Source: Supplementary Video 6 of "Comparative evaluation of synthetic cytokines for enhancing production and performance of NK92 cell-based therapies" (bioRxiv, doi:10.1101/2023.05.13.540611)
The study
The authors engineer NK92, a human natural killer-like cell line, to express different synthetic cytokines, and compare the lines for growth and for activity against K562 tumour cells in culture.

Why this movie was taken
It is one of a series of co-culture assays, with K562 alone and K562 plus control NK92 filmed separately. Here the NK92 express membrane-bound IL2 (mbIL2, IL2 fused to IL2Rβ) and were kept without added IL2 for 1 day before mixing with K562 at about 3 NK92 per K562. K562 express mScarlet-I; NK92 carry the near-infrared protein miRFP720; DAPI in the medium marks cells that have lost viability. Display colours are not stated; they appear to be red for K562, green for NK92 and blue for DAPI, so red and blue together would look magenta. Single field, 10x objective, imaged every 5 min for 4 h; the file has 25 frames, so probably about 10 min apart. Clock at top right. The four white boxes are not explained. No scale bar.

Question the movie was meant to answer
How do the two cell populations behave together over 4 h, and does the viability of the K562 cells change, when and where?

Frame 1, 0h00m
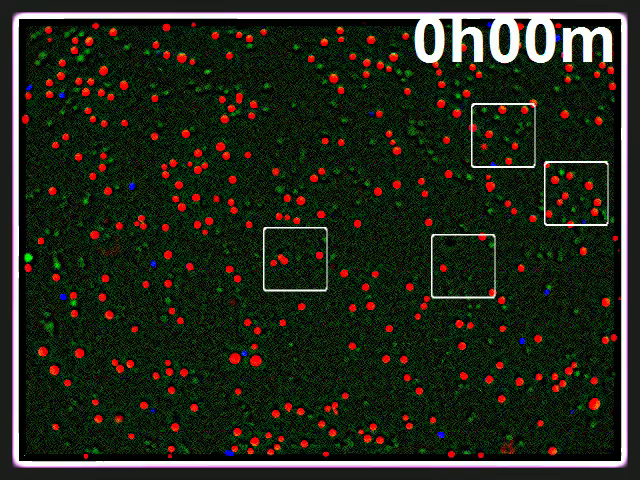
NK92 cells are cytotoxic lymphocytes that crawl, touch other cells and kill the ones they recognise. K562, a leukaemia line, is a classic target because it shows almost no HLA class I, the signal that normally restrains NK cells. In other work, an NK cell that engages K562 forms a synapse and releases perforin and granzymes; as the target's membrane fails, DAPI can enter and bind its DNA. NK92 normally needs added IL2 to survive and stay cytotoxic; in other work, a different membrane-bound IL2 kept NK92 growing without added IL2 and raised their perforin release and killing of K562 (PMC10086201). Here the tethered IL2-IL2Rβ fusion should supply that signal on the cell's own membrane, probably with the common γ chain through JAK-STAT5, so the test is whether NK92 still kill after a day without added IL2.

At the start, the K562 are overwhelmingly intact: hundreds of rounded, mScarlet-bright cells lie mostly singly or in small groups, without DAPI. The NK92 are scattered between them, densest toward the upper part of the field, with no large clusters yet. Their miRFP720 is faint, so the visible number probably understates the 3:1 ratio. The dozen or so DAPI-positive cells lack clear mScarlet, so they are a pre-existing dead background whose identity is unclear: dead NK92, or K562 that have already leaked their reporter.

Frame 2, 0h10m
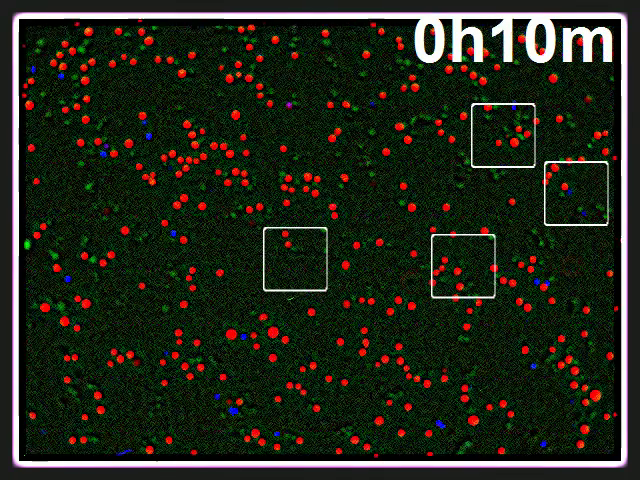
The two populations are still settling and meeting, with perhaps the first sign of target death. Almost all K562 remain round, mScarlet-bright and DAPI-free. One or two cells, in the upper left and upper centre of the field, now show mScarlet and DAPI together, which suggests K562 whose membrane has failed before all their reporter leaked out. Ten minutes is fast but possible for perforin-mediated damage in other work. Still, neither cell can be followed back to an intact K562 held by an NK92, so death before mixing remains possible.

DAPI-positive cells rise from about 12 to 20, but most still lack mScarlet, and some may have settled or drifted in.

The K562, which grow in suspension, have been reshuffled completely: their new positions match the old ones no better than chance. K562 filmed alone are reshuffled almost as thoroughly and grow in number, so settling and liquid flow, not NK92, probably account for this. The looser K562 groupings in the upper left therefore need not reflect attraction. NK92 touch a few K562, but no large mixed clusters have formed.

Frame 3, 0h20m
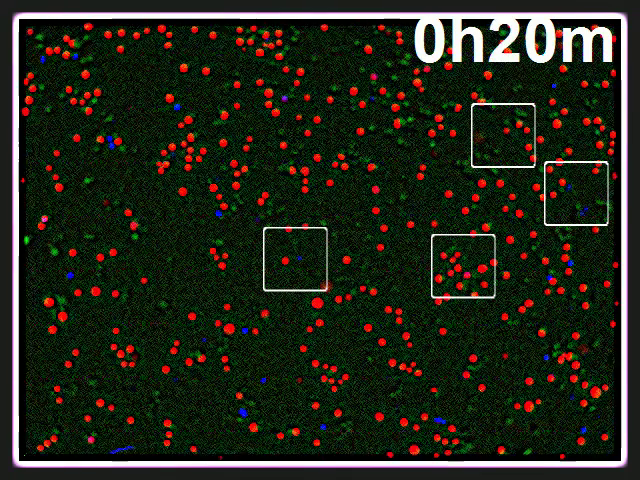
The first wave of K562 membrane failure now looks more convincing, while cells are still settling into view. About half a dozen cells carry mScarlet and DAPI together, including cells near the left edge, in the upper centre and inside the lower-right box. Several remain round and mScarlet-bright with only modest DAPI, as expected if the membrane has just begun to leak and most of the reporter is still inside. They are single cells spread across the field, which fits separate NK92-K562 encounters rather than one killing focus. NK92 lie near some of them, but their faint miRFP720 and the 10-minute gaps prevent linking a particular contact to a death. K562 filmed alone show no double-positive cell at this time, which makes spontaneous death a weaker explanation, though transient DAPI overlap remains possible.

Most K562 are still intact. Visible K562 have risen from about 260 at the start to about 310, so some dying cells may have arrived rather than died here. Small mixed groups occur in the NK92-rich upper part, without large clusters. Only about a third of K562 can be matched to their earlier positions, so regrouping still cannot be read as NK92 recruitment.

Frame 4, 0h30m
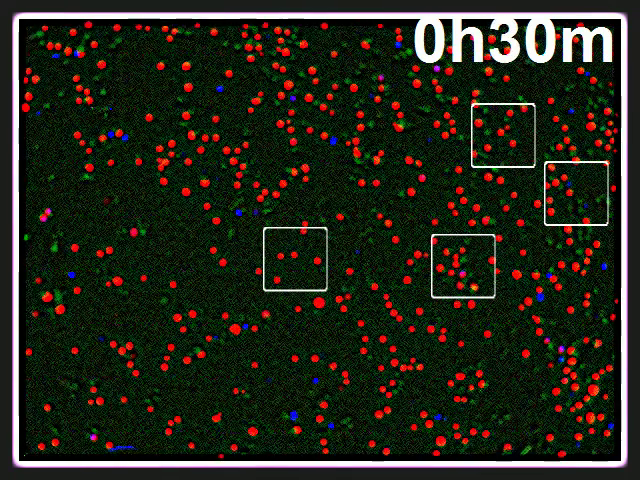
K562 membrane failure is progressing in individual cells as well as appearing in new ones. In the lower-right box, what is probably the same K562 has gained DAPI while still holding mScarlet, with NK92 close beside it. A double-positive cell near the lower-left edge, which has barely moved, has roughly doubled its DAPI while its mScarlet begins to fall. This persistence makes transient overlap a weaker explanation for these cells: DAPI is probably reaching the DNA faster than the reporter is leaking out.

Toward the lower right, two or more double-positive K562 now lie near NK92 and a DAPI-positive cell without clear mScarlet. That could be a small local killing site, but K562 visible in this part of the field also jump by about a third in ten minutes as cells settle in, so the dying cells may have arrived with them. Across the field, K562 in view have risen to about 370, and K562 filmed alone rise in the same way.

Roughly ten K562 are now double-positive, still a small minority. NK92 overlap a few DAPI-free K562, including one in the lower-right box, consistent with contact before any visible damage, though nearby cells could simply overlap in projection.

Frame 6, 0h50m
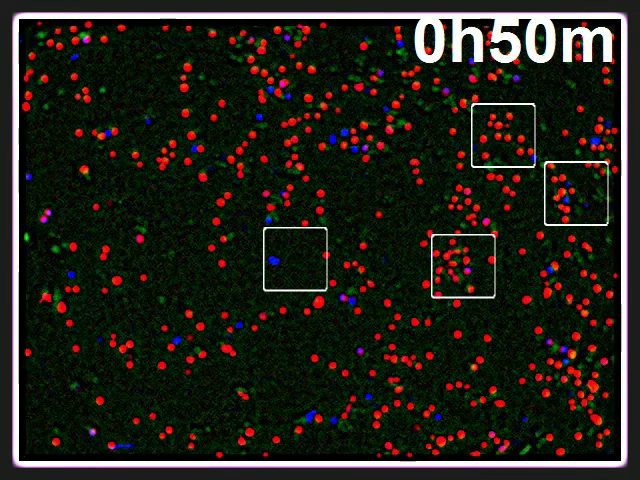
Target killing is spreading, and small mixed NK92-K562 clusters are starting to hold together. Between 16 and 20 K562 now carry mScarlet and DAPI together, roughly double the earlier number, though most remain intact. The clearest case is just above the lower-right box: a K562 that hardly moves gains DAPI steadily, with NK92 against it, while keeping its mScarlet. Inside that box, the persistent double-positive cell grows richer in DAPI relative to mScarlet, as expected if reporter leaks out while DNA staining continues.

K562 around that cell have drawn closer, with NK92 among them, and a similar knot in the right-hand box tightens around cells positive only for DAPI. Most K562 across the field now stay within about a cell diameter over ten minutes, so the early reshuffling has largely ended and NK92 adhesion and crawling become the likelier cause of these knots.

The central box shows the limit: its K562 mostly move out rather than lyse there, and its DAPI-positive clump probably drifted in. K562 filmed alone show only one double-positive cell at this time, so NK92 are the likely cause of most of these deaths.

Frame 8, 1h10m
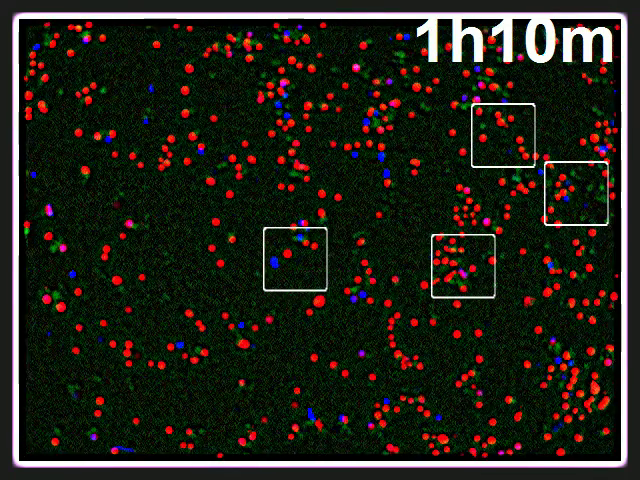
The strongest evidence yet for target killing is a K562 intact at 0h50m that loses membrane integrity beside NK92. Near the left edge, this K562 hardly moves and is DAPI-free with an NK92 against it at 0h50m, holds DAPI and undimmed mScarlet at 1h00m, and is brighter in DAPI by 1h10m. Just below, another K562 flanked by NK92 gains DAPI more weakly. In the upper centre a third, with NK92 close by since 0h30m, had begun to take up DAPI by 0h50m and brightens further. That fits contact-dependent perforin damage, although the synapse is not resolved. Not every case shows contact: near the lower-left edge a K562 beside an already dying one gains DAPI with no NK92 visible.

Roughly 25 to 30 K562 are now double-positive, about 7% of those in view. The persistent cell above the lower-right box keeps its mScarlet undimmed, so reporter loss can take tens of minutes or more.

A knot of K562, NK92 and DAPI-positive cells travels about five cell diameters into the central box in ten minutes, while K562 a short way off barely move. NK92 crawling and adhesion are therefore likelier carriers than general flow, although one separate K562 shifts along the same path and a local current is possible. The upper-right box loses K562 mainly through movement.

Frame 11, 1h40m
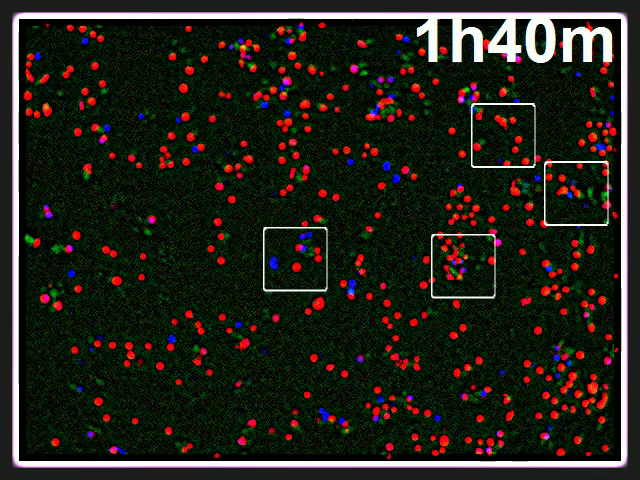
Killing is becoming concentrated where NK92 gather K562 into tight aggregates. In the lower-right box, K562 draw inward around NK92 over about half an hour, and DAPI-positive cells in the aggregate rise from one to about three, not all of which still hold clear mScarlet. The K562 group just above, with few NK92 inside, stays loose and mostly DAPI-free. Because these neighbours respond differently, flow alone poorly explains the compaction; NK92 crawling and adhesion, probably through integrins such as LFA-1, would pull cells together.

Just above the upper-right box, scattered cells condense into a knot with NK92 at its core and several double-positive K562 around it, although some dead cells may have been drawn in. Further left, an NK92-rich cluster also tightens, with some K562 appearing elongated or crowded together.

Dense packing probably gives each NK92 repeated access to targets, but serial killing cannot be resolved. Most K562 elsewhere remain intact. The long-followed double-positive cell has now moved to the lower-right box's edge, still holding mScarlet. Near the left edge, the K562 seen to fail beside NK92 also keeps most of its reporter, 40 minutes after its DAPI appeared.

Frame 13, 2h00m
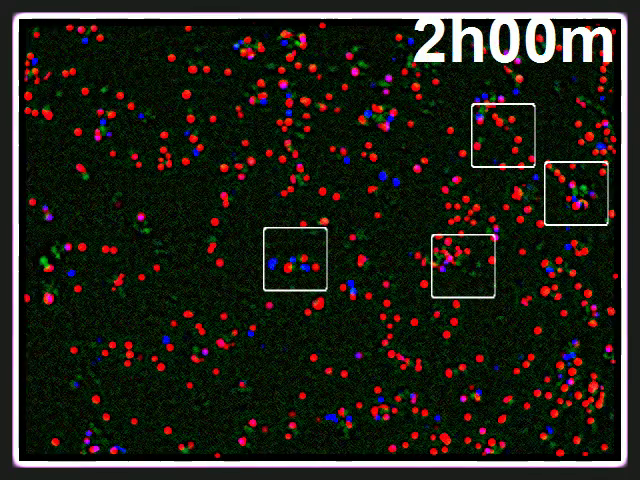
NK92 and K562 are converging into a shared killing site in the right-hand box. At 1h40m the NK92 there lay mostly to one side of the K562. The two groups then approached from opposite sides, and by 2h00m NK92 sit in the middle of a tight knot with K562, DAPI-only cells and about two double-positive K562 around them. Uniform flow would not bring them together this way, so NK92 crawling and adhesion probably contribute.

At the corner of the lower-right box, a K562 beside NK92 appears to become double-positive, next to the long-followed dying cell, which still holds mScarlet. The aggregate inside that box persists, with DAPI clear in one or two mScarlet-positive K562. One or two cells at the top of the loose group above it are also double-positive, so damage is not confined to dense clusters.

The knot above the upper-right box has spread into it and looks richer in DAPI-only cells. Reporter loss could explain this, but so could cell exchange. About one in eight K562 in view is now double-positive; most remain intact.

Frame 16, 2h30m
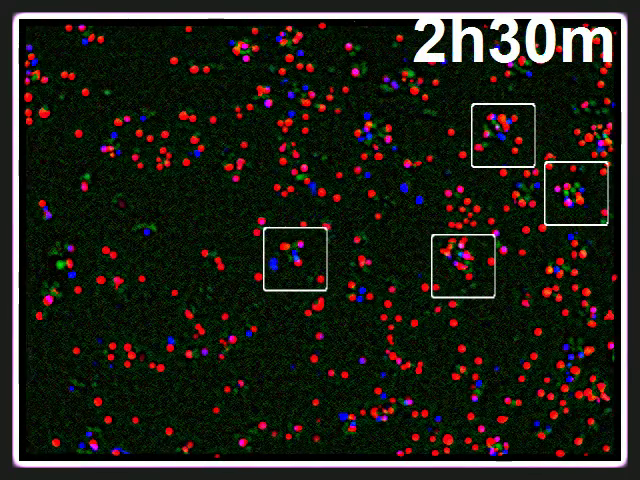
NK92 and K562 are now compacting into a second tight mixed aggregate, in the upper-right box. The knot at that box's corner changes little at first, stretches toward a nearby chain of K562 by 2h20m, then merges with them into a compact group by 2h30m. Two K562 in the same box barely move, so uniform flow cannot explain it; NK92 crawling and adhesion are likelier.

Membrane failure continues inside such contacts. In the right-hand box, double-positive K562 around the NK92 core rise from about two to three. In the central box, one K562 appears double-positive from 2h10m and a second begins to gain DAPI.

Reporter loss can now be read in a single target. Near the left edge, the K562 that took up DAPI beside NK92 at about 1h00m has lost more than a third of its mScarlet since 2h00m while its DAPI grows. A DAPI-only cell can therefore be what remains of a killed K562.

The lower-right aggregate spreads, then tightens, while the loose K562 above it stay mostly DAPI-free. The dying pair at its corner separates, both still holding mScarlet. Most K562 elsewhere remain intact, so killing is still limited and patchy.

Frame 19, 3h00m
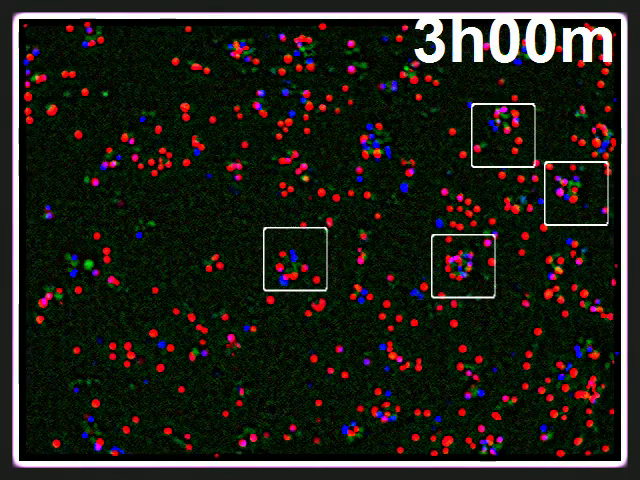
NK92-K562 aggregates are maturing into compact killing sites, and the lower-right box is the clearest example. Its ragged group first loosens slightly, then by 3h00m closes into a rosette, with K562 ringing a core of NK92 and DAPI-positive cells. Several of these K562 carry DAPI with mScarlet, while most of the loose group just above hardly moves and stays DAPI-free. That contrast again favours NK92 adhesion and local perforin delivery over general toxicity.

Near the left edge, a K562 held by one bright NK92 since about 2h00m becomes a single-cell case of killing: it is DAPI-free at 2h30m, takes up DAPI from 2h40m, and by 3h00m has lost almost half its mScarlet. The earlier dying K562 beside it probably becomes DAPI-only at 2h40m, about 100 minutes after its membrane failed.

In the upper-right box, double-positive K562 around the NK92 rise from about two to five. Left of that box, a mixed cluster tightens as DAPI-only cells rise from about three to six or seven; these could be K562 that have lost reporter, dead NK92 or recruited dead cells.

In the central box, K562 gather around NK92, and one double-positive K562 persists to 2h50m with fading mScarlet, but none is clear at 3h00m. Most K562 elsewhere remain intact.

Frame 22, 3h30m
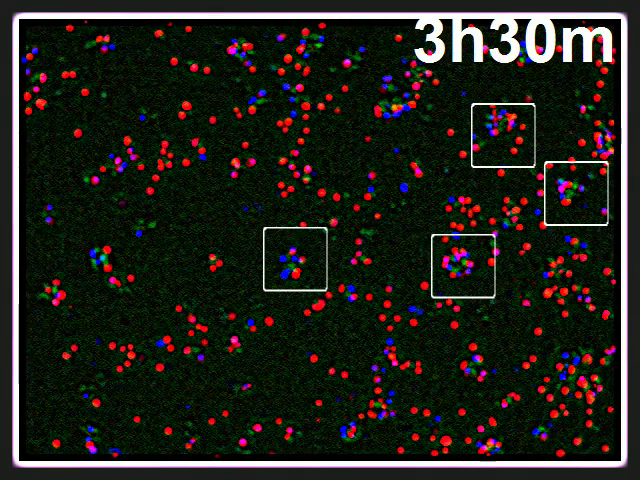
NK92 are now moving whole mixed aggregates as well as compacting them. The cluster left of the upper-right box travels about four or five cell diameters over half an hour, carrying NK92, K562 and DAPI-only cells toward another mixed group, while nearby single cells barely move. Near the left edge, NK92 with attached DAPI-positive cells close on two nearly stationary K562 and join them. Such local, directed movement probably reflects NK92 traction and adhesion rather than flow. The K562 killed there beside the bright NK92 is almost free of mScarlet by 3h10m, within about half an hour of taking up DAPI.

In the lower-right box, the rosette loosens, then closes again around its NK92 core. Between four and six K562 at its rim look double-positive, while the loose group above stays mostly DAPI-free.

In the upper-right box, K562 look smaller and irregular; double-positive cells fall from about five to one as DAPI-only cells rise from about two to three or four. That is what reporter loss after lysis would produce, though overlap in the knot could contribute. The central knot tightens in the same way, with fewer K562 and more prominent DAPI-only cells, but one K562 left and others may overlap. Most K562 outside aggregates remain intact.

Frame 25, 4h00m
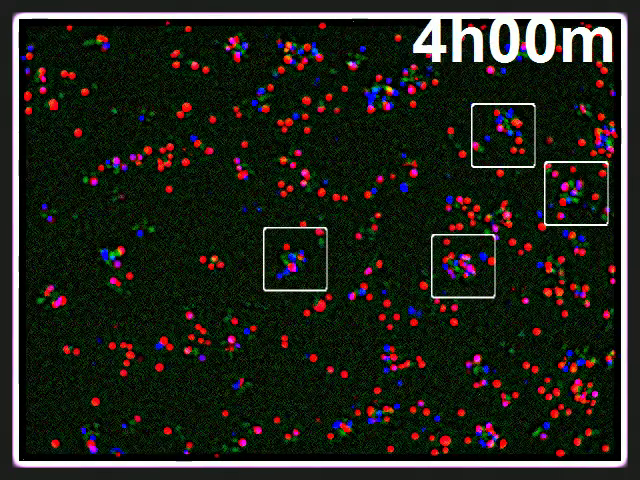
NK92 are still recruiting K562 into new aggregates at four hours while older ones remodel. At the top of the field, left of centre, K562 that were strung out in a mixed chain converge between 3h50m and 4h00m into a tight group with NK92 and DAPI-positive cells. The travelling cluster first draws in nearby DAPI-only cells, forming a ring around NK92, then opens and recompacts close to its neighbour without clearly merging. Dead cells therefore stay attached or are swept along, so DAPI-only cells in a cluster did not all die there.

In the upper-right box, mScarlet-bright K562 around the NK92 dwindle while DAPI-only cells become more prominent, consistent with reporter loss after lysis, though overlap could contribute. The lower-right rosette opens and closes again with about the same double-positive number, so killing there is not clearly accelerating. One or two K562 in the loose group above now look double-positive, weakening the contrast between them.

Overall, about 70 K562 in view, nearly a quarter, now carry DAPI with mScarlet, and over 80 cells are DAPI-only. Double-positive K562 have visible NK92 beside them about twice as often as DAPI-free ones. K562 filmed alone end with one double-positive cell, and K562 with control NK92 with about five, so most of this death needs NK92. Most K562 outside aggregates remain intact.

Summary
NK92 kill by contact. In other work, they adhere to K562 and release perforin and granzymes; DAPI then enters failing targets. Here mbIL2 should supply the IL2 signal. At 0h00m, K562 are scattered, mScarlet-bright and almost all DAPI-free. For about 40 minutes cells settle and are reshuffled, as they are in K562 filmed alone. About ten K562 are double-positive by 0h30m and 25 to 30 by 1h10m, when a K562 followed from its intact state becomes DAPI-positive beside NK92.

From about 0h50m, mixed groups persist. By 1h40m the lower-right aggregate has compacted, followed by the right-hand group at 2h00m and the upper-right at 2h30m. Neighbouring cells barely move, so NK92 crawling and adhesion probably drive this. From 3h00m to 4h00m the aggregates open, reclose, travel and gain cells. DAPI-only cells become prominent in several, through reporter loss, which two left-edge K562 appear to show, and through recruitment of dead cells or NK92 death. Many K562 outside them remain intact at 4h00m.

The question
Largely answered. The populations change from scattered cells to NK92-centred aggregates, clearest on comparing 0h00m and 0h30m with 1h40m, 2h30m and 4h00m. K562 viability falls gradually: cells holding both mScarlet and DAPI go from none to about 2% of visible K562 at 0h30m, 7% at 1h10m, 12% at 2h00m, 18% at 3h00m and 23% at 4h00m, while DAPI-only cells rise from about 12 to 85. From 2h00m, 63 to 70% of double-positive K562 have visible NK92 beside them, against 22 to 31% of DAPI-free K562, and the excess holds for K562 outside clusters. K562 alone end with one double-positive and 9 DAPI-only cells, and with control NK92 about 5 and 14. This supports contact-dependent killing after a day without added IL2, stronger than by control NK92. The total number killed stays uncertain because DAPI-only cells lack identity, and visible K562 fall by about a fifth after settling even when alone. Nor is mbIL2 proven responsible: each film is one field, fewer NK92 are visible in the control, and mbIL15 NK92 also gather K562 yet leave only about 6 double-positive.

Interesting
1. K562 can admit DAPI yet hold mScarlet for very different times: one probably kept it undimmed from 0h40m to at least 3h20m, one faded over about 100 minutes, and one within about half an hour. In other work, NK-struck targets also lost a small dye either almost at once or slowly over an hour (PMC2980494). Lesion size or partial repair could set the delay. Fairly confident of the spread, not its cause. Test with dyes of graded size, faster imaging and perforin-deficient NK92.

2. Dead cells stay within NK92 aggregates that travel and remodel (3h00m to 4h00m). NK92 may detach poorly, or dead cells may be sticky; retention could either slow serial killing or concentrate targets. Confident of retention, unsure of its effect. Test by blocking LFA-1 and tracking individual labelled NK92.

3. A loose K562 group stays mostly DAPI-free beside the lower-right rosette for over two hours, though one or two are positive by 4h00m. NK92 access may limit killing more than K562 resistance. Moderately sure of the contrast, tentative on cause. Test by varying NK92 density, and by re-exposing surviving K562 to fresh NK92.

